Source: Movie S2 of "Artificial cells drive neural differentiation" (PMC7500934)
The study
The authors build artificial cells, lipid vesicles containing an E. coli S12 cell-free transcription-translation mix, designed to make and release the neurotrophic factor BDNF. They test the vesicles, and the cell-free reaction on its own, on mammalian cells and on frog axons.

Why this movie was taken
It is the negative control of the axon test. Whole eyes from Xenopus laevis embryos (stage 24) were cultured at 20°C on poly-lysine and laminin, and single retinal ganglion cell (RGC) axons were filmed. This culture received the "No DNA Template" S12 reaction, the same mix without the DNA encoding BDNF (1:200 in the methods); no artificial cells were added. The companion Movie S1 shows cell-free expressed BDNF. Single panel, apparently transmitted light (the methods give brightfield, 40x), no fluorescent marker. The leading tip of an axon is its growth cone. Eight time points, 5 min apart, over 35 min; no clock or scale bar is printed. Whether the first frame precedes the addition is not stated.

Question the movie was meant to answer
How does the axon, including its tip, behave over 35 min with the reaction mix lacking the BDNF template, and how far does it move?

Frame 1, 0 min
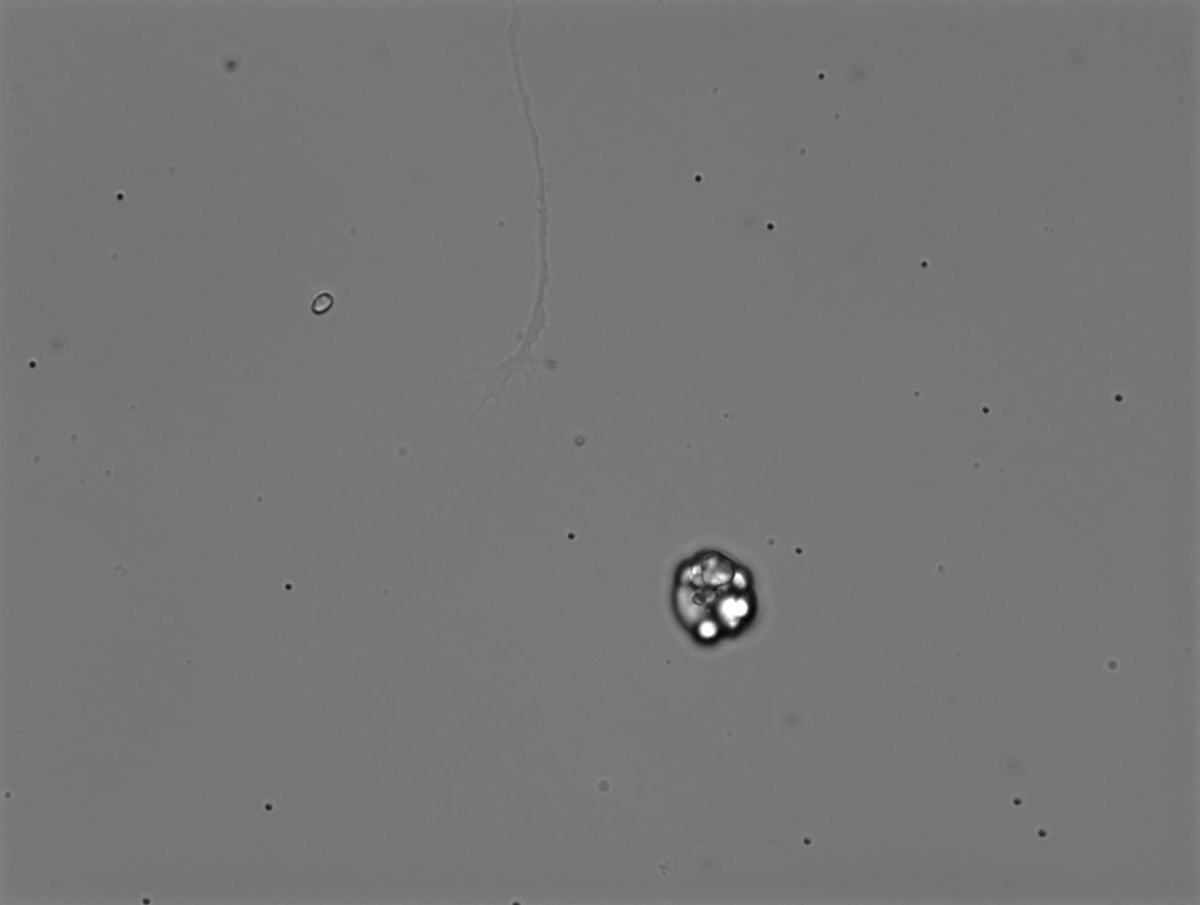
A retinal ganglion cell (RGC) is extending an axon over laminin, with its cell body presumably in the cultured eye outside the field. From work on such neurons, bundled microtubules support the shaft and carry supplies to the growth cone. There, actin polymerization pushes out filopodia and lamellipodia while actomyosin pulls the network rearward. Integrins gripping laminin convert that turnover into traction, and microtubules entering stabilized protrusions consolidate new shaft. BDNF binding to TrkB can modulate this machinery and promote outgrowth or branching. Without the BDNF template, this culture tests what the axon does in the bacterial extract, salts and energy mix alone, so any effect of the mix can be separated from that of BDNF.

At this time point the axon is intact and attached: its shaft is continuous, without obvious beading or long branches. It ends in a slender growth cone whose several fine filopodia fan mostly to one side of the shaft's axis, suggesting actin-based exploration, though one frame cannot show whether it is advancing. No broad lamellipodium leads the tip, but just behind it the axon widens into a thin membrane margin, scalloped along the side away from most filopodia, as if held at several separate contacts with the laminin. The rounded, highly refractile body ahead, not touching the axon, is probably a yolk-filled embryonic cell shed from the explant; no artificial cells were added.

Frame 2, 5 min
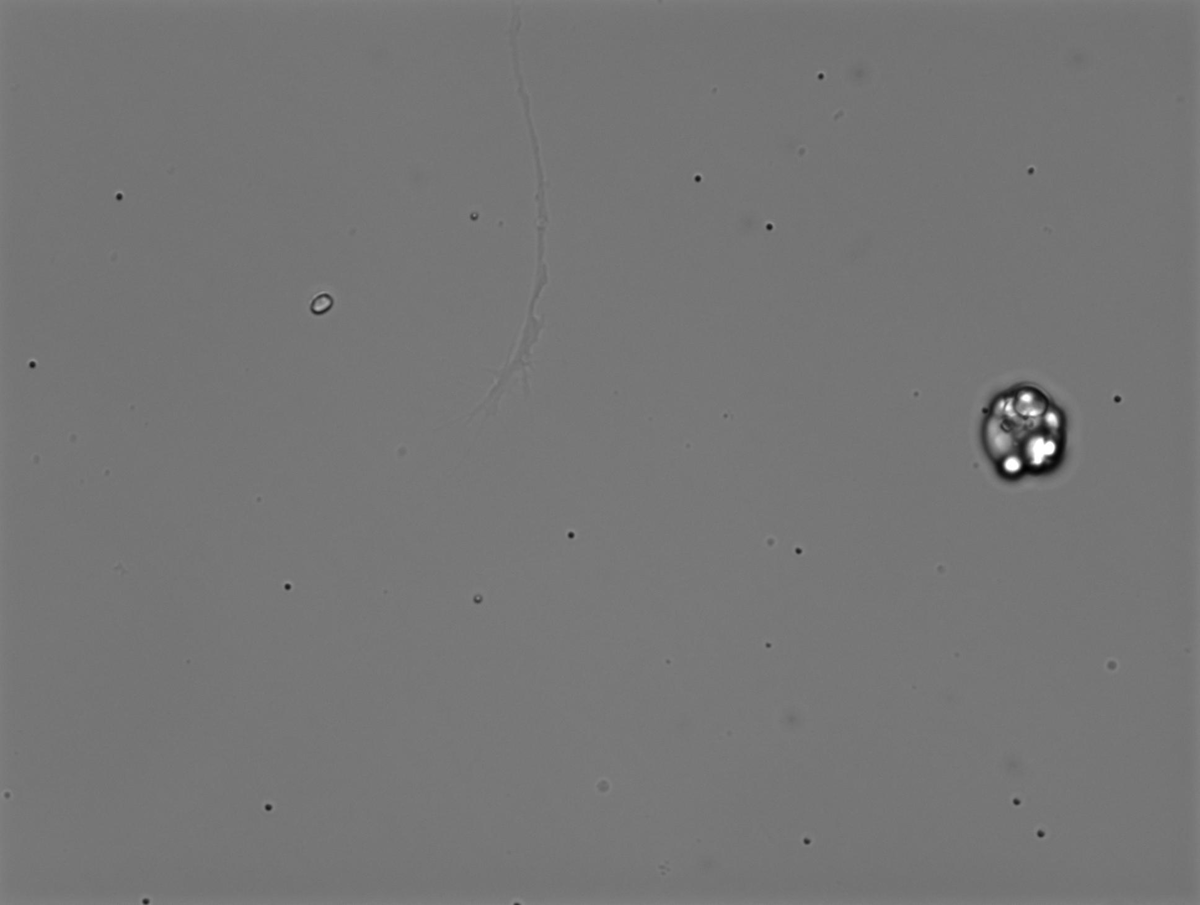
The growth cone is remodelling and advancing, so it remains motile in this culture. Most of the long filopodia that reached sideways at 0 min have shortened or swung round, and the fan now points more nearly along the axon's course. The tip has thickened along the base of one of the earlier forward filopodia, and fine filopodia reach beyond it. A likely explanation is that adhesion to laminin stabilized that filopodium, letting cytoplasm and microtubules enter while unsupported neighbours retracted. The thicker tip gains nearly half the diameter of the large refractile cell, but one interval does not establish a growth rate.

Just behind the tip, the scalloped membrane margin seen at 0 min persists, with a few short filopodia at the old growth-cone position, so adhesions there probably still hold. The shaft farther back keeps its path, with no sign of retraction or beading.

The refractile cell has moved nearly four of its own diameters while keeping its orientation and internal pattern, so it is loose and was probably carried by fluid flow rather than crawling.

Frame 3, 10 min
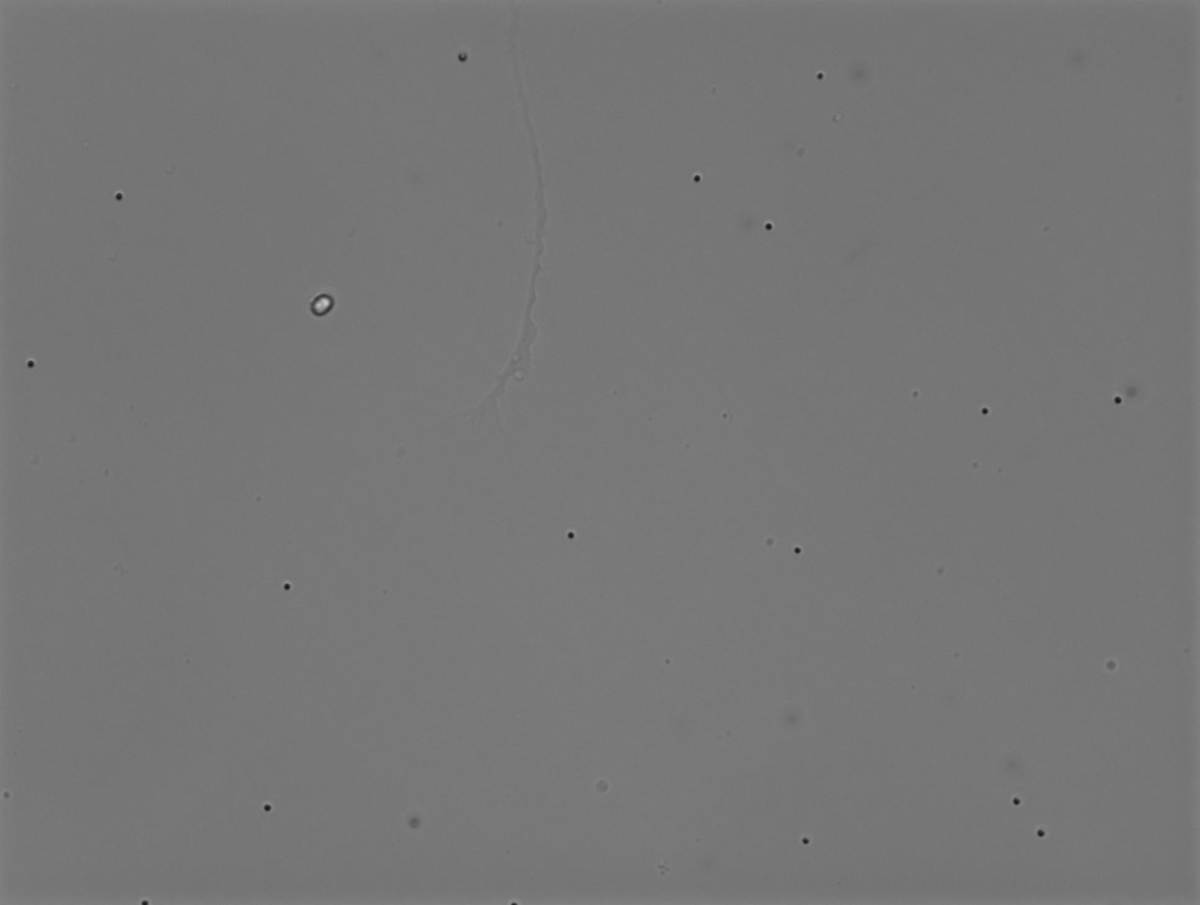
The growth cone keeps exploring but gains little ground, so the advance of the first interval has not continued at the same pace. Its thicker tip moves only slightly on the laminin, while the filopodia turn over. The forward filopodia of 5 min have been replaced, and the tip now forks into two fine processes of similar reach: one turned away from the shaft's course and easier to see, the other very fine and pointing ahead, with short filopodia between them. Actin assembly is probably being matched by retrograde flow and filopodial retraction, with neither branch yet consolidated by microtubules.

Behind the tip, the scalloped margin has become smoother and lobed, and several side filopodia there have gone. Two small rounded structures now sit at or on it. The larger matches the loose particles drifting through the medium in size, so an adhering particle is more likely than a ruffle or endocytic vacuole. The adjacent shaft has shifted slightly sideways, which could reflect tension or local detachment, but remains continuous and unbeaded.

The refractile cell has left the field, supporting passive drift.

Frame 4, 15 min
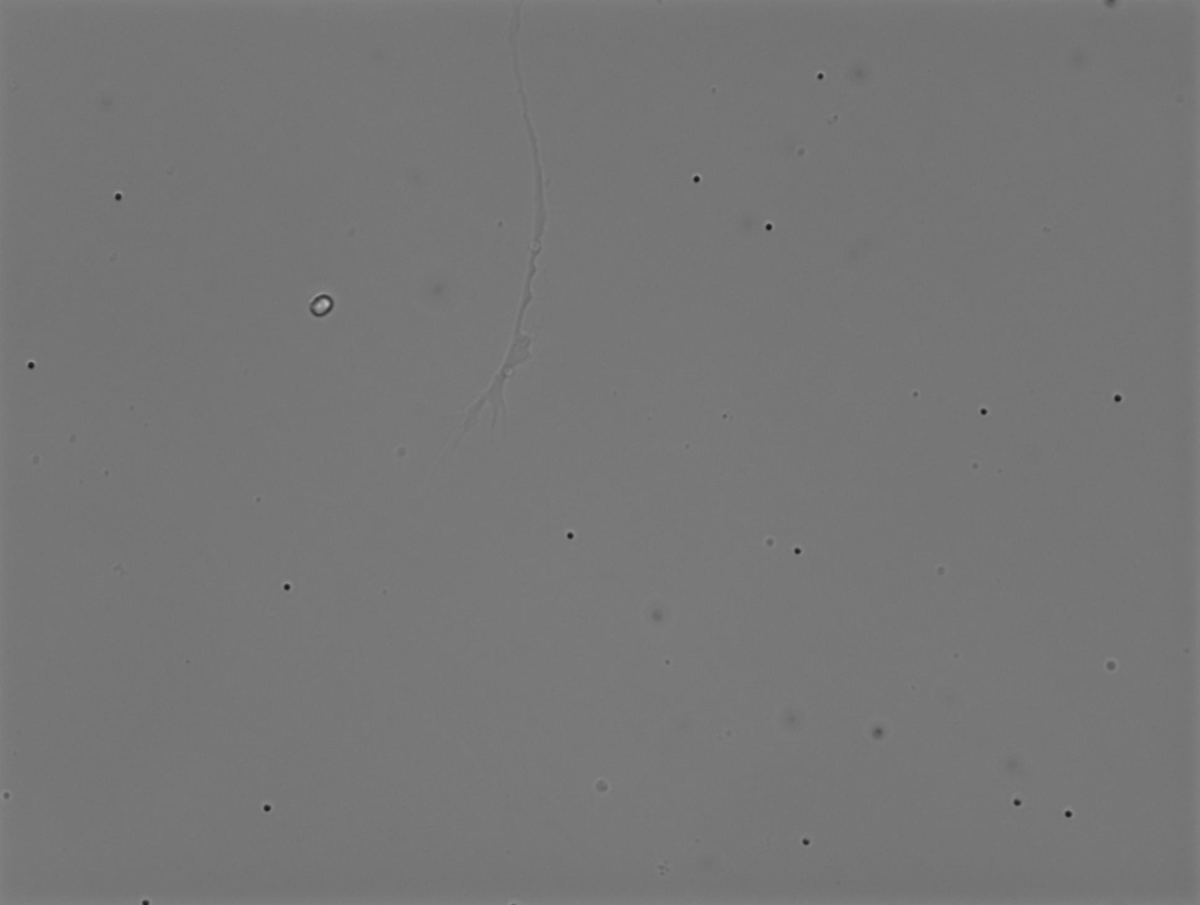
The growth cone has shifted from a two-pronged pause to a broader fan and makes another small advance, so the mix without BDNF template still permits motility. Several distinct filopodia now radiate ahead. The leading process on the turning side has thickened near its base, and a very fine filopodium reaches well beyond it, pointing more forward than the turning-side process seen at 10 min. Renewed actin assembly with better grip on laminin is probable, and cytoplasm or microtubules may be entering the favoured process. Most of the gain is in fine filopodia, which can withdraw, so it is not yet new shaft.

Behind the fan, the smooth lobe has become an angular, wedge-shaped veil with very fine threads beyond its outer edge. The shaft beside it has moved toward the inside of the axon's curve by about a tenth of the large refractile cell's diameter, while the veil's outer edge has stayed near its old place. The veil is therefore probably actin-rich membrane held by old laminin contacts as tension draws the shaft away. A rounded structure still sits at the axon's margin, slightly shifted in the direction the shaft moved, which suits a particle stuck to the membrane. The shaft remains continuous without retraction or fragmentation.

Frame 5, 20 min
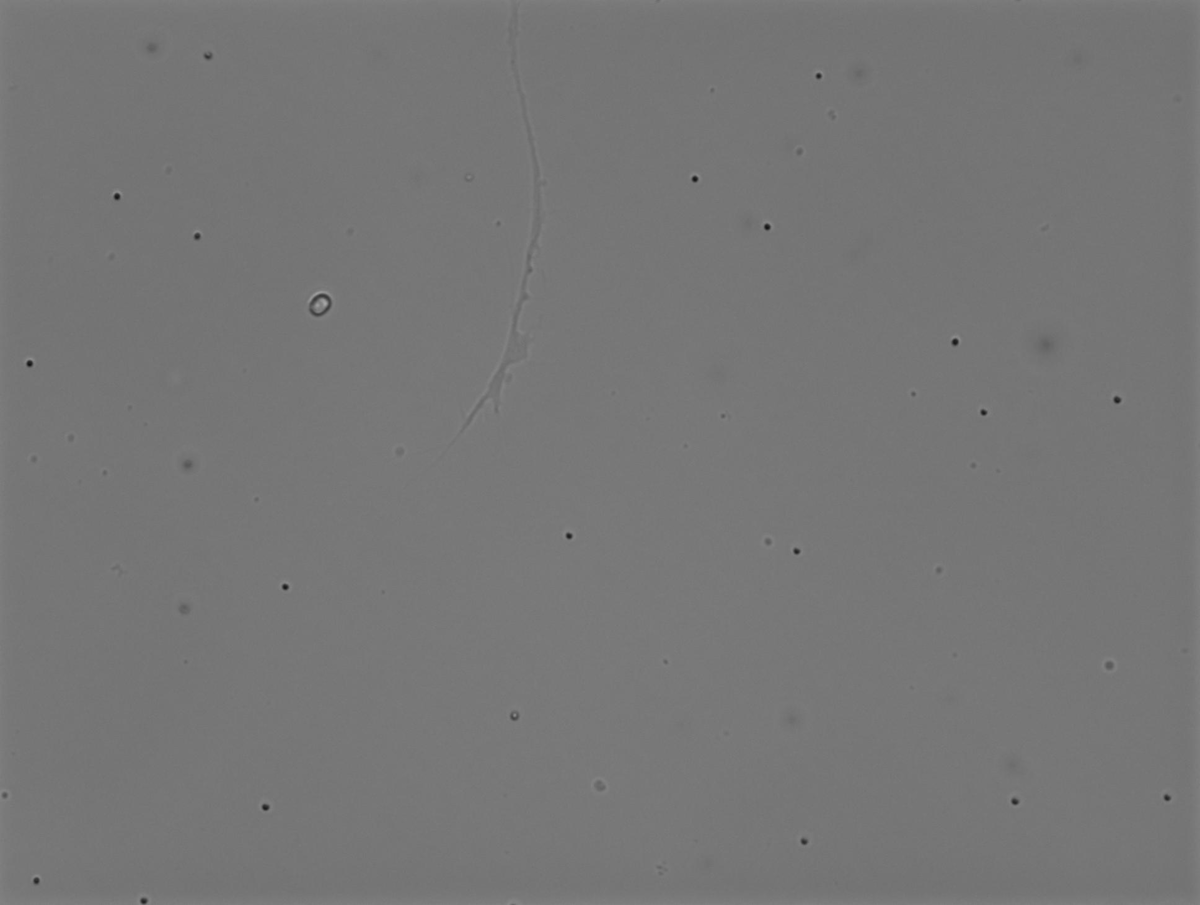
The growth cone is consolidating one direction: its broad fan has narrowed to a single tapered leading process on the turning side, plus a short spur where the middle filopodia were. The thicker part of the favoured process is more continuous and slightly farther forward. It ends in two very fine filopodia, the longer reaching about as far as the one at 15 min but swung farther to the turning side, so fine exploration continues ahead of it. Probably actin protrusion has eased in the losing filopodia while microtubules and cytoplasm enter the adherent one, though neither is labelled.

Behind the tip, the wedge-shaped veil is fuller, but its outer edge has not spread, and the fine threads beyond it lie where they were at 15 min. They are probably retraction fibres, membrane threads still stuck to laminin where the growth cone passed, rather than new filopodia. Short spikes along the shaft may be similar; none is yet a branch. The axon remains continuous and unretracted without the BDNF template.

A small refractile body beside the axon has kept its place since 0 min, so it has settled; it is about a quarter the diameter of the large drifting cell.

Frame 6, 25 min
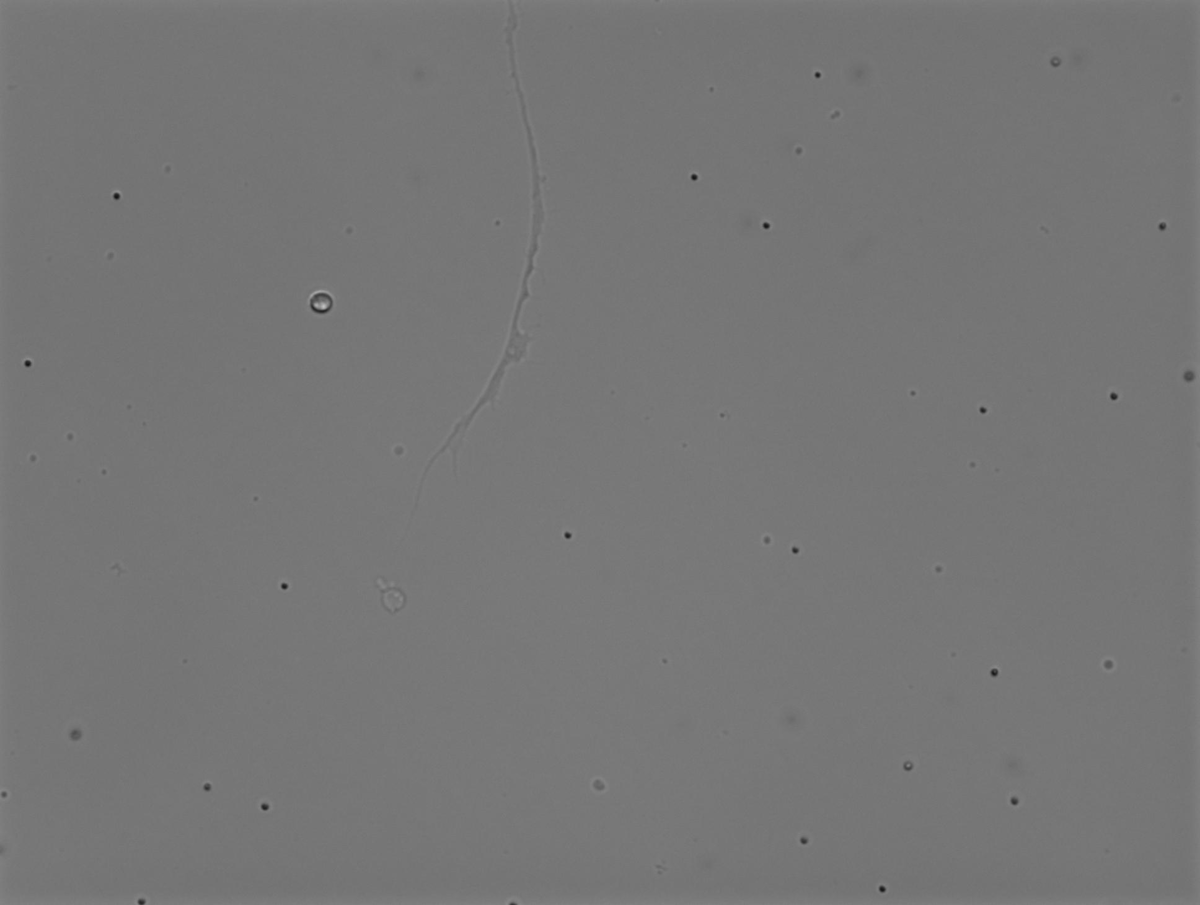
The growth cone is now advancing along the process it had favoured, its clearest forward step since the first interval in this mix without BDNF template. The axon thickens well into what was a thin tapered process at 20 min, and the short spur beside it has shrunk almost into the shaft margin. This supports the earlier idea that one process was being consolidated, probably by microtubules and cytoplasm entering it while actin in the spur was withdrawn. The new tip forks again: a long, very fine process curves back toward the axon's original course, with a shorter one beside it. Much of the extra reach is in these thin extensions and may be temporary.

The veil behind has become more compact and ruffled, with small rounded structures in it. Local actomyosin contraction and membrane uptake could explain this, though adhering particles are possible. The fine threads beyond it have kept their positions, as expected of anchored retraction fibres. The shaft remains continuous.

A pale, blebbed cell or vesicle has appeared ahead. The long process points toward it, but contact is not resolved, so attraction cannot be inferred.

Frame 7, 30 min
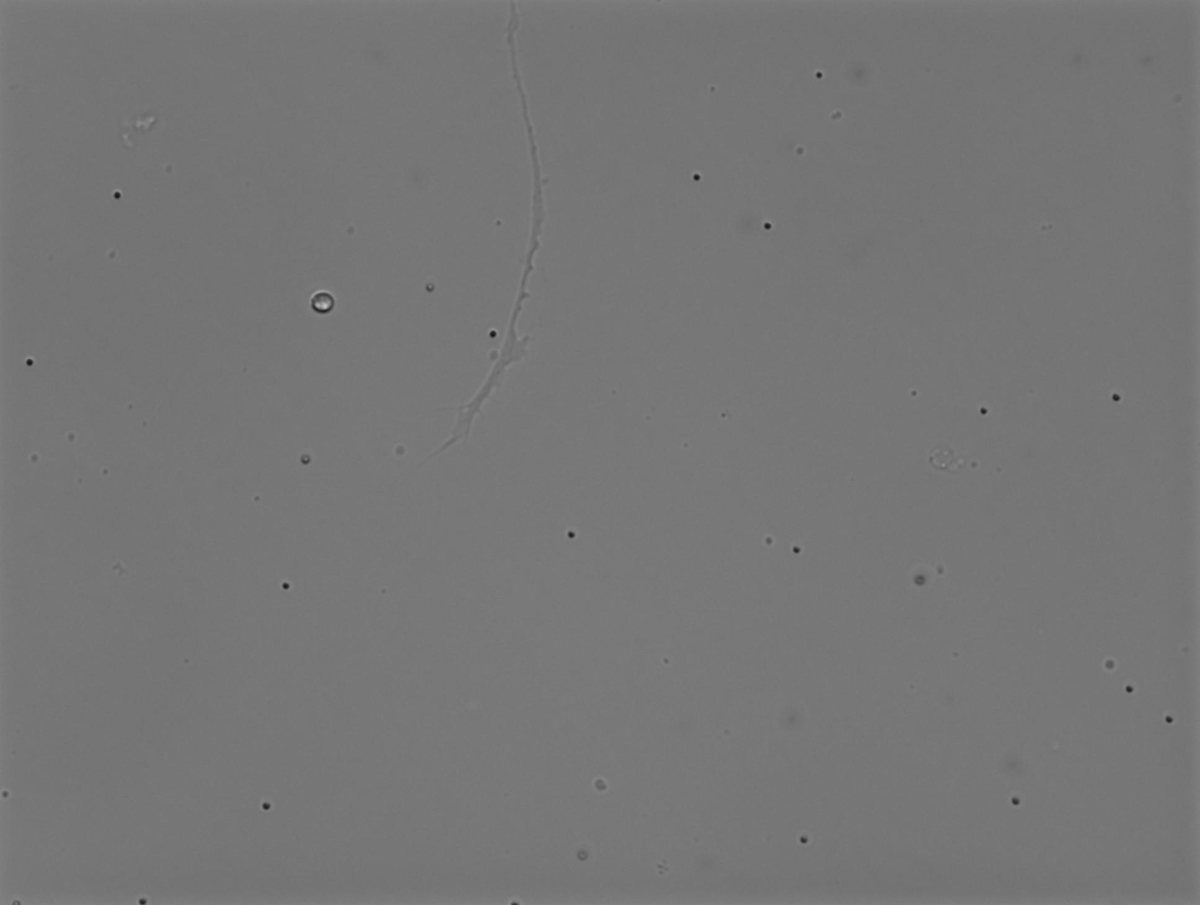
The growth cone has given up most of its newest reach while holding the thicker axon behind it, so this interval is a partial withdrawal of the tip rather than retraction of the axon. The long fine process that curved ahead at 25 min has gone beyond its base, and the shorter one beside it is reduced to a small spur. The remaining leading process is short and tapered, still on the turning side. The growth cone has widened behind it, sending fine filopodia sideways. Probably the long process lacked firm laminin adhesion or microtubule support, so retrograde actin flow outpaced assembly there while protrusion continued nearby.

The veil farther back has shrunk to an angular flap with short projections, consistent with its actin-rich membrane being withdrawn. The shaft remains continuous and unbeaded.

The pale blebbed cell is no longer ahead, so the long process had not lastingly captured it; whether its departure affected the process is unknown.

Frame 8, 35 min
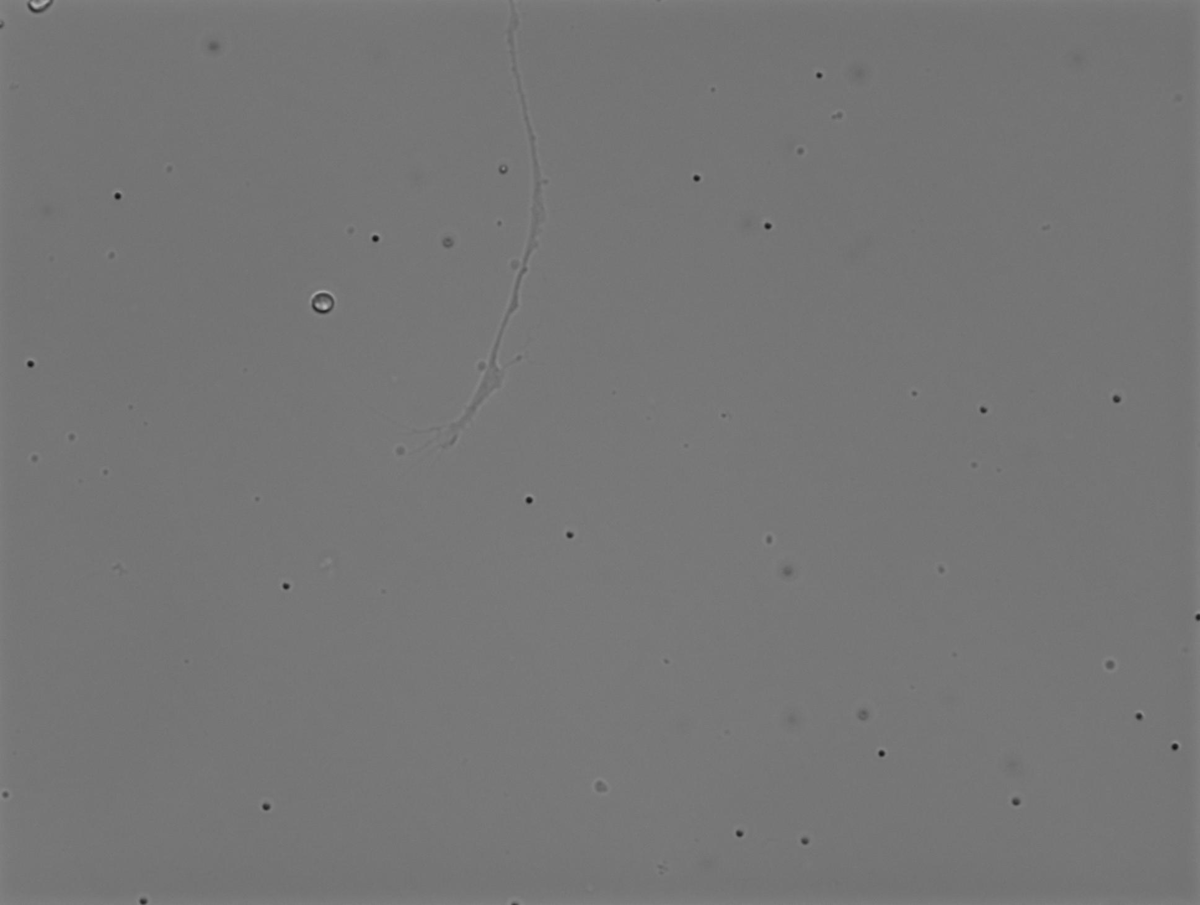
The growth cone has returned to exploration without clear net advance: its single tapered leading process has been replaced by a fan of fine filopodia, some reaching farther to the turning side, beside a short, thicker lobe. Renewed actin assembly probably drives the filopodia, while the thick axon behind them has gained little, so no new direction is yet consolidated.

Farther back, the shaft has straightened and shifted again toward the inside of its curve, thinning just behind the veil. This continues a sideways drift seen since the first intervals, which now totals about a quarter of the large refractile cell's diameter. The veil is now a compact wedge closer to the tip. A thin side process runs from it back to its former place and meets the fine threads that have stayed there since 15 min. Tension pulling the axon off lateral contacts, with a few old adhesions still holding, therefore fits better than fresh side protrusion. Small flares remain along the shaft.

Across 35 min without BDNF template, the axon stays continuous and motile, alternating small advances with pauses and withdrawal. Its net advance is about one diameter of the large refractile cell, and with no scale bar it cannot be converted to micrometres. One axon cannot show whether the mix altered its normal rate.

